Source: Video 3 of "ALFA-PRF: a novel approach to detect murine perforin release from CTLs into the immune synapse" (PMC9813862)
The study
The authors put a short ALFA-tag at the amino-terminus of mouse perforin, the pore-forming protein of cytotoxic T cells, and use fluorescent anti-ALFA nanobodies in the medium to try to follow it in live cells.

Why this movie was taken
It is a higher time resolution recording than the authors' usual 5 min intervals. Primary mouse CD8 T cells (OT1) carrying Lifeact-mScarlet and tagged wild-type perforin (ALFA-PRF-WT) are imaged immediately after being added to glass coated with anti-CD3/CD28, an activating surface standing in for a target cell. Red is Lifeact-mScarlet (actin); green is FluoTag-X2 anti-ALFA Atto 488 nanobody (tagged perforin). Single overlay panel. Imaging is at the coverslip plane, probably by TIRF, though the caption does not state the mode; whether the cells also lack their own perforin is not stated for this movie. One frame every 5 s, 225 frames; the printed clock runs from 0 to 1120 s. Scale bar 5 µm.

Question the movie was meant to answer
How do the actin and nanobody signals at the contact surface change over time after the cells are added, and how are any changes related in time and place?

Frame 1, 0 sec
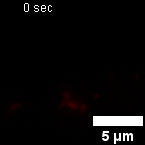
A cytotoxic CD8 T cell kills by clamping onto its target, remodelling cortical actin at the contact, and releasing granules that hold perforin and granzymes into the narrow cleft between the cells. In other work, actin first drives spreading and then thins at the centre of the synapse, where granules dock and fuse. Here anti-CD3/CD28 on glass replaces the target, engaging the T cell receptor complex and its costimulator across a flat surface. Lifeact-mScarlet reports F-actin near that surface. The anti-ALFA nanobody is in the medium and should not cross an intact membrane, so it should mark tagged perforin only once this is exposed to the outside, by granule fusion or on material left at the surface. The recording can therefore test whether perforin exposure follows actin clearance, and whether it occurs in the same place.

At time zero the T cells are only just touching down. Lifeact appears as a few dim, separate patches, the largest an irregular cluster about 2–3 µm across, probably the tips of ruffles or microvilli making first contact rather than a spread lamellipodium. Which patches belong to the same cell cannot yet be told. No nanobody signal is detectable, so there is no evidence of exposed perforin at the contact yet.

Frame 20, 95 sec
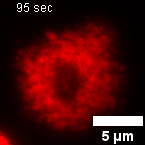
The T cell has gone from probing to building a synapse, and its centre has already lost about half of the F-actin it first gathered there. For the first 30 s it touched the glass only through small Lifeact patches that shifted and vanished, which fits exploratory microvilli or ruffles. By 50 s a broad, dim footprint had formed, probably because receptor engagement triggered Arp2/3-driven branched actin growth and adhesion, and Lifeact then brightened as more cortex came close to the surface.

The centre filled before it emptied: Lifeact there roughly tripled from 60 to 80 s, when only a pinhole gap of up to 1 µm broke it. Clearance then came within 15 s, leaving a zone about 3 by 4 µm at half the level of the surrounding ring by 95 s. The ring itself grew denser and the ragged edge spread to about 11 µm, so this is redistribution rather than general loss. Local disassembly and outward displacement could both contribute, as could the central membrane lifting off the glass.

No nanobody signal is visible, so actin clearance precedes any detectable perforin exposure here.

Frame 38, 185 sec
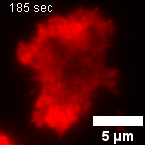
The T cell does not keep its first actin ring: the central clearance is transient, and a symmetric synapse gives way to a lobed, actively remodelling contact. The depleted zone widened until about 110 s, inside a dense Lifeact ring. By 140 s it had largely filled to an intermediate level while F-actin concentrated in a few edge lobes, probably through renewed local polymerisation, or because the central membrane settled closer to the glass.

These lobes are short-lived. A dense focus at the lower-left margin at 140–155 s had dispersed by 170 s, and by 185 s new dense patches stood at opposite ends of the contact. This turnover within about 15 s suggests competing protrusion sites rather than fixed structures. Between them the edge has pulled in, leaving thin spikes that may be retraction fibres, and the centre is dim again, though less sharply bounded.

Still no nanobody signal is visible, so the first clearance passed without detectable perforin exposure; low actin alone is evidently not enough.

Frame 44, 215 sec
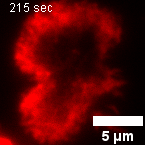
The T cell clears F-actin from the contact a second time, so the synapse is cycling between open and filled states rather than maturing once. Two dim gaps in the larger lobe, separated by a band of Lifeact at 195–200 s, merged by 205 s. They then deepened into a depleted zone about 6 by 4.5 µm, wider than the one at 95 s. Only faint actin specks remain inside it, perhaps residual foci.

As the centre emptied, the lobe's outer edge advanced and became denser, consistent with polymerisation moving to the rim while inner filaments disassemble. The smaller lobe follows later: its dense focus dispersed from about 200 s, leaving a dimmer middle and a dense flank. The dim interior continues through the waist, favouring one cell with two lobes. The right-hand spikes persist and lengthen slightly, so some may be filopodia rather than retraction fibres.

No nanobody signal is visible, so this larger clearing also lacks detectable perforin exposure so far.

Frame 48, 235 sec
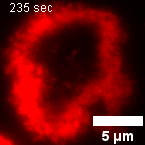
The T cell turns its two-lobed contact back into one synapse, re-spreading at the waist so that a nearly continuous actin ring encloses one shared clearing. In the left notch, small Lifeact foci appeared by 220 s, and new lamellipodium had largely filled it by 230 s. Actin there first bulged inward, then its inner edge thinned as the outer edge advanced, leaving a dense band by 235 s. This fits rim polymerisation with disassembly behind it, though myosin-driven compaction could also contribute. On the right, actin filled in between the spikes, forming a fan that joined the upper lobe by 230 s, so the spikes probably served as adhesive guides for re-spreading.

The smaller lobe's interior has emptied into the larger clearing, now about 8 µm long, strengthening the one-cell reading. Faint actin specks persist inside, some becoming short streaks, so clearance is not complete.

There is still no visible nanobody signal, even with the widest clearing so far.

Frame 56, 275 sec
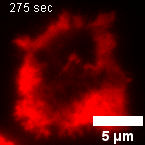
The T cell breaks the symmetry of its newly rejoined synapse, building actin on one side while losing it on the other. By 250 s the remaining right-hand notch had filled, and F-actin became densest there by 260 s, probably through local branched polymerisation. Over the same period the opposite, upper-left rim weakened, and after 260 s its edge pulled in by about 2 µm. It now forms thin, inward-curved arcs strung between pointed corners, as expected if adhesions pin the membrane while myosin tension draws in the edge between them; loss of polymerisation alone could also let it recede. The dense left band has shrunk and fragmented too.

The clearing stays open despite this retraction, so it does not depend on an expanding rim. Inside it, the actin specks have given way to a brighter, bent filamentous structure about 2 µm long, suggesting local assembly or bundling, or a membrane fold nearing the glass.

No nanobody signal is visible.

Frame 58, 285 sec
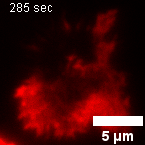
The T cell gives up the upper-left side of its synapse within about 10 s. The thin arcs there largely disappear by 280 s, leaving Lifeact patches at the old corners, which shrink to faint streaks by 285 s. The corners outlasting the edge between them supports their being adhesion sites. The arcs fade without visibly sweeping inward, and the haze inside the upper clearing fades too, so the membrane probably peeled off the glass, perhaps under myosin tension; rapid actin disassembly could contribute.

The dark upper area can therefore no longer be read as a clearing within attached membrane. Haze persists below the bent filaments, which have linked to the remaining right arm and may now mark a new margin. The lower lobe keeps its actin-rich rim, though dimmer, so anchorage there continues.

A tiny, faint nanobody-channel speck appears in the upper dark area at 280 s only. It could be noise or stray nanobody and is not convincing perforin exposure.

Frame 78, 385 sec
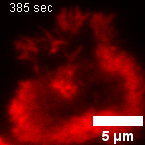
The T cell first consolidates a smaller synapse, then tears down the new border and spreads again, so losing the upper side was a temporary setback. From 285 to 320 s the lower rim dims and its edge draws in, leaving spikes, probably retraction fibres. F-actin meanwhile grows along the bent filaments and closes a ring by 320 s, supporting the idea that they marked a new margin.

This margin becomes the densest part of the ring by 335–350 s, then mostly dissolves, leaving a focus about 2–3 µm across beside a clearing that now extends beneath it. Dense actin shifts to the advancing right and lower rim, consistent with polymerisation moving outward, though contraction could have compacted the focus.

The vacated upper side was never quite bare: faint radial spikes persist there after the retraction, and from about 340 s Lifeact patches grow among them near the old corners into spiky, partly linked pads. The same membrane probably re-engages surviving anchors, although a neighbouring cell cannot be excluded.

The only nanobody signal is a single-frame speck in the upper dark area at 380 s, so lasting perforin exposure remains undetected through this further round of clearing.

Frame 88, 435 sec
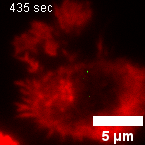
The T cell has probably begun exposing perforin, and it does so inside a zone already low in F-actin. A nanobody punctum appears at 400 s in the upper part of the clearing and recurs at the same place through 435 s. A second, about 1 µm away, recurs from 410 s, and a third appears deeper inside at 435 s. The repeated return of the first two fits tagged perforin held on membrane or glass after granule fusion, although stuck nanobody is possible and no fusion is seen directly. The delay fits other CTLs, whose granules reach the synapse about 6 min after contact (PMC4448150). Local actin was already sparse at 385 s, so clearance came first, and earlier clearings show it does not suffice. In the upper dark area a speck at 420 s reappears where one flashed at 380 s, so weak material may sit there too.

The synapse also shifts sideways. Its left rim dims and recedes about 2 µm, leaving spikes whose tips stay near the old edge, probably retraction fibres, while the right rim advances. The upper pads spread outward as the arm linking them to the contact dissolves, making a neighbouring cell more plausible.

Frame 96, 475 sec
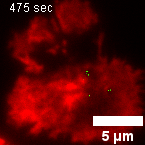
The T cell flips its synapse's polarity, rebuilding the left side it had just given up while perforin exposure probably continues. By 450 s the lower left spikes have filled into a lobe that soon passes their old tips by about 1 µm, and the notch above closes by 470 s. The spikes thus probably act as adhesive guides for Arp2/3-driven re-spreading.

The right rim meanwhile dims and becomes ragged, and low-level F-actin invades the clearing from that side. Two dense foci build at its left border from 460 s, by assembly or compaction.

Nanobody puncta become more numerous: the upper group persists, and the deeper punctum recurs near its 435 s position. One upper punctum holds its place as actin advances onto it, suggesting tagged perforin anchored to glass or stationary membrane rather than carried by actin flow. A right-hand pair is clear only at 475 s, after one weak speck beside it at 465 s, so it remains provisional. Growing recovery of actin shows that exposed material can persist as the clearing closes.

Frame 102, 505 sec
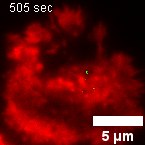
The T cell moves its clearing instead of simply closing it: F-actin refills the old right-hand clearing while a new one opens in the left lobe it has just rebuilt. The left lobe first pushes its lower edge outward, then its interior thins from about 490 s. By 505 s a depleted zone about 4 by 2 µm lies behind a dense, curved rim, again consistent with polymerisation at the edge and disassembly behind it. The lower dense focus dissolves as this zone expands, while the upper one persists as a band.

Perforin exposure does not visibly follow the new clearing. The upper nanobody group stays in place, supporting anchored material; the right-hand puncta recur until 485 s, then fade as actin refills there, perhaps through removal or bleaching. Fainter signals flicker nearby, so continued release is uncertain.

The left pad joins the main contact by 495 s without a visible boundary, making the neighbouring-cell reading less secure, though two abutting cells remain possible.

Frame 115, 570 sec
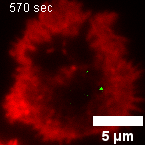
The T cell reassembles its broken contact into one large synapse, and a probable new perforin exposure follows as F-actin thins locally. The right rim spreads upward to meet the upper right pad by 540 s, while the other pads widen and join, leaving a ragged actin ring at least 14 µm across, reaching the edges of the recorded field, with a narrow notch at the top. This makes the one-cell reading more likely again.

Inside, the lower clearing expands upward and rightward. The actin that had refilled the older clearing largely dissolves between 525 and 540 s, and only a fragmented band separates the clearing from the upper dark area. Disassembly in place probably contributes, since the actin fades as well as shifting outward.

A nanobody punctum appears at the thinning right border at 540 s, while Lifeact there is still falling, and is stronger at 560–570 s, staying nearly in place. It fits fresh granule release, though better nanobody access to older material, or stuck nanobody, could look similar. The upper punctum has outlasted both refilling and reopening, supporting anchorage independent of actin.

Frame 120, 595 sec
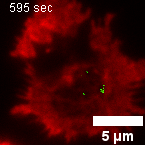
The T cell again withdraws from its left side while shifting actin to the right, as its strongest perforin signal so far builds. The dense left actin focus narrows into a pointed prong by 580 s and the edge beside it recedes about 2 µm, leaving thin spikes. This fits lost polymerisation plus contraction against surviving adhesions. The neck to the upper left pad thins almost to a break as that pad becomes denser, so the unity of this contact is again less secure. The right rim advances, but the upper right pad frays.

The right-border nanobody cluster becomes irregular and just under 1 µm across by 575 s, then gains signal while Lifeact around it also rises. Exposure here therefore grows as local actin returns rather than stopping with it. Elsewhere, recovering cortical actin is reported to end granule fusion (PMC7177831), so slow nanobody binding to already exposed perforin is as plausible as further fusion. Weak F-actin meanwhile refills the lower clearing, and a denser patch forms beside the cluster from 585 s. The upper punctum stays put; a central one recurs intermittently.

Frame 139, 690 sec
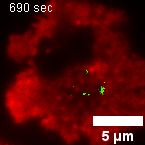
The T cell rebuilds its left side in one rapid burst, while exposed perforin stays where it was. The prong retracts by 625 s and the margin is bare spikes at 640 s. Dense F-actin then fills their bases by 660 s, and by 690 s the lobe has passed their tips by at least 1.5 µm, reaching the edge of the recorded field, its densest actin having shifted to the rim. This repeats the earlier spike-to-lobe cycle and suggests renewed branched polymerisation on surviving anchors.

The upper right pad spreads to meet the upper left one, and a thin link joins the left lobe. This again favours one contact, with a roughly 5 µm dark area nearly encircled. Only brief, isolated specks appear inside that area, some back at earlier spots, so the emptiest zone is not the main perforin site; its membrane may be off the glass.

The right-border nanobody cluster consolidates by 610 s, keeps gaining signal until about 620–645 s although actin around it stays patchy and raised, then holds. Central puncta become more numerous, most clearly at 660 s, then fewer, so further release is possible but unproven.

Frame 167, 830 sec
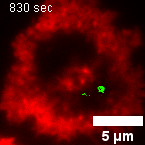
The T cell passes through a near-global retraction and re-spreading, ending with its most complete actin ring so far. The upper rim breaks into spikes by 735 s and is largely gone at 760 s, when the left, lower and right margins are spiky too. Recovery follows the same order: the upper rim refills from about 775 s, the left and lower rim by 805 s, and the ring closes by 830 s. Loss and renewal of branched actin therefore probably travel around one contact, with spikes again serving as anchors, which strengthens the one-cell reading.

Inside, F-actin compacts into a roughly 3 µm island of foci beside the upper dark area, while the lower clearing reopens around the nanobody cluster. As local Lifeact falls to about a third of its 740–765 s level, the cluster becomes compact and its signal rises by nearly half, mostly between 785 and 805 s. That fits a second pulse of release at the same site, although better nanobody access or the membrane settling could also explain it. The central pair stays put but sparse. The long-lived upper punctum fades by 805 s and is undetectable at 830 s, where an actin focus now lies; bleaching, detachment or uptake could explain its loss.

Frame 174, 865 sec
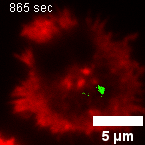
The T cell cannot hold its complete ring: within about 20 s it enters another near-global retraction. Spreading continues briefly as actin fills the lower-left notch by 840 s, but the left edge is already pulling in. By 850–855 s spikes project from most of the margin, and by 865 s the left edge has receded roughly 1 µm and the ring has gaps on either side of the upper left pad. That pad grows denser as the rest of the rim thins, which argues against bleaching and fits lost branched polymerisation with local compaction by myosin. Spiky phases near 640, 750 and now 860 s hint at a cycle of roughly 110 s.

The central island sharpens into separate foci as the rim fades, suggesting a differently regulated actin pool, perhaps WASP-dependent foci as described in other T cell synapses.

The nanobody cluster and sparse central pair hold position with only flickering outlines, so rim collapse neither drags exposed perforin inward nor brings evident new release.

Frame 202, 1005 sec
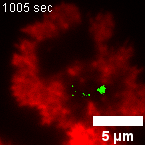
The T cell completes another collapse and re-spreading, and more nanobody puncta become visible as its central actin island dissolves. The island's foci largely fade by 890–910 s. From about 895 s a small group of puncta recurs near the island's lower edge, just over 1 µm from the central pair, and persists through 1005 s despite flickering. Local actin loss thus again precedes or accompanies the gain. Several of these puncta lie where weak ones flickered earlier (most around 640–735 s), so older material becoming more accessible to nanobody is as likely as new release; stuck nanobody also remains possible. The original cluster stays fixed.

Rim loss continues until about 935 s, leaving a concave left edge and little upper rim. From 960 s the left margin refills and advances about 2 µm, as dense actin also builds inward, consistent with renewed branched polymerisation. The upper pads re-spread, but the top stays open. This prolonged spiky phase weakens the earlier suggestion of a regular 110 s cycle.

A much brighter Lifeact patch reaches the lower rim by 980 s, probably a neighbouring cell. It could alter adhesion there, but no response is clear yet.

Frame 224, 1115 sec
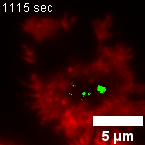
The T cell undoes its latest left-side spread and, near the end of the recording, contracts to a smaller contact centred on its exposed perforin. The left lobe holds until about 1025 s, then concentrates F-actin at its lower edge by 1040 s as the interior thins. By 1080 s the margin has receded roughly 2 µm to bare spikes, probably through lost branched polymerisation and contraction against adhesions. The left link to the upper pad breaks into patches, opening the upper dark area outward. Actin partly refills the spike bases by 1095 s and the right rim recovers, but the left spikes are not overtaken.

The bright lower patch, probably a neighbouring cell, has largely withdrawn by 1115 s, and moderate actin now borders the clearing below.

The nanobody cluster stays fixed despite this retraction. The central pair looks stronger by 1095–1115 s, and the newer puncta recur while flickering, so their exposed material persists. Further release or gradual nanobody binding could explain the gain. Overall, low actin precedes or accompanies perforin exposure without being sufficient for it.

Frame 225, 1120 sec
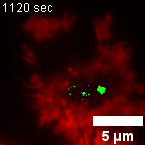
The T cell ends the recording with its synapse still unsettled, and nothing in this last 5 s amounts to a new event. F-actin looks slightly denser along the lower-left margin while the left spikes remain bare. This could be the start of another refilling, but one frame cannot separate it from flicker. A second small actin focus beside the one bordering the upper dark area is equally provisional.

The nanobody cluster keeps its place in the low-actin clearing. The central pair and the scattered puncta near the left actin border change outline without a clear net gain, which fits weak signals near the detection limit rather than fresh granule fusion.

Across the movie, the first clearing preceded lasting nanobody signal by about five minutes, and several clearings passed without any. Low cortical actin therefore seems permissive for perforin exposure, with granule delivery or docking probably also limiting. Once exposed, the material mostly stays put while actin repeatedly collapses and regrows around it.

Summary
A cytotoxic T cell grips its target with an actin-rich contact, thins cortical actin locally, and there releases granules carrying perforin. Here the cell touched the glass through small Lifeact patches (0–30 s), spread by about 50 s, gathered F-actin at its centre until 80 s, and opened its first clearing by 95 s. It never settled into a stable ring. Clearings filled, reopened or moved (about 140, 215, 320, 505 and 570 s). Margins retracted to spikes and often refilled past them within tens of seconds, probably by branched polymerisation on surviving adhesions. A nearly complete ring at 830 s was collapsing by 865 s.

Recurring nanobody puncta, probably exposed perforin, began at 400 s inside low-actin membrane. A second site appeared at 540 s, became a cluster by 575 s, grew until about 620–645 s, gained again near 800 s, and stayed put to 1120 s. Another group became regular after about 895 s, partly at spots that had flickered before. Late in the recording the contact shrank around this material. Whether the upper pads belong to the same cell remains uncertain, although they regrew among faint surviving spikes and repeatedly joined the ring.

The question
The movie answers this partly. In time, actin clearance came first: it was evident by 95 s, whereas lasting nanobody signal began at 400 s, after several clearings without any. That delay fits other CTLs, whose granules reach the synapse about 6 min after contact (PMC4448150). In place, puncta first appeared where actin was sparse (400–435 s) or thinning (540 s, about 895 s), and the cluster's later step near 800 s came as actin thinned around it. Yet its largest growth, from 575 to 645 s, came while local actin was returning, so the two are not simply opposed. Low actin seems permissive but not sufficient.

The movie does not show that clearance causes release. It follows mainly one cell without a granule marker, and the hard-edged nanobody display may hide weaker, earlier signal: isolated specks flash in the upper dark area from 280 s. The paper's control movies support the tag and calcium dependence: empty-vector cells, and tagged cells in EGTA, also form actin-poor centres but show virtually no nanobody signal on the cells, at 5 min intervals.

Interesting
First, exposed perforin seems uncoupled from actin flow. The cluster's centre stayed within a few tenths of a micrometre from 575 to 1120 s, and a punctum seen at 475 s has counterparts at nearly the same place at 830 and 1120 s. Material stuck to glass could explain this. I am confident of the immobility, not its cause. Comparing glass with a fluid bilayer would test it.

Second, release may favour one site. The cluster gained signal in steps, about 575–645 s and again near 800 s, suggesting repeated fusion nearby, or slow nanobody binding and changing access. Confidence is low. Imaging a pH-sensitive granule marker alongside centrosome position would separate these.

Third, spikes may store spreading history, since lobes repeatedly regrew over them (450, 660, 805 s), and faint spikes outlasted the upper retraction before pads regrew there (340 s). Confidence is moderate for the pattern and low for the mechanism. Labelling LFA-1 or talin, and inhibiting Arp2/3 or myosin II, could test whether they are adhesive guides.

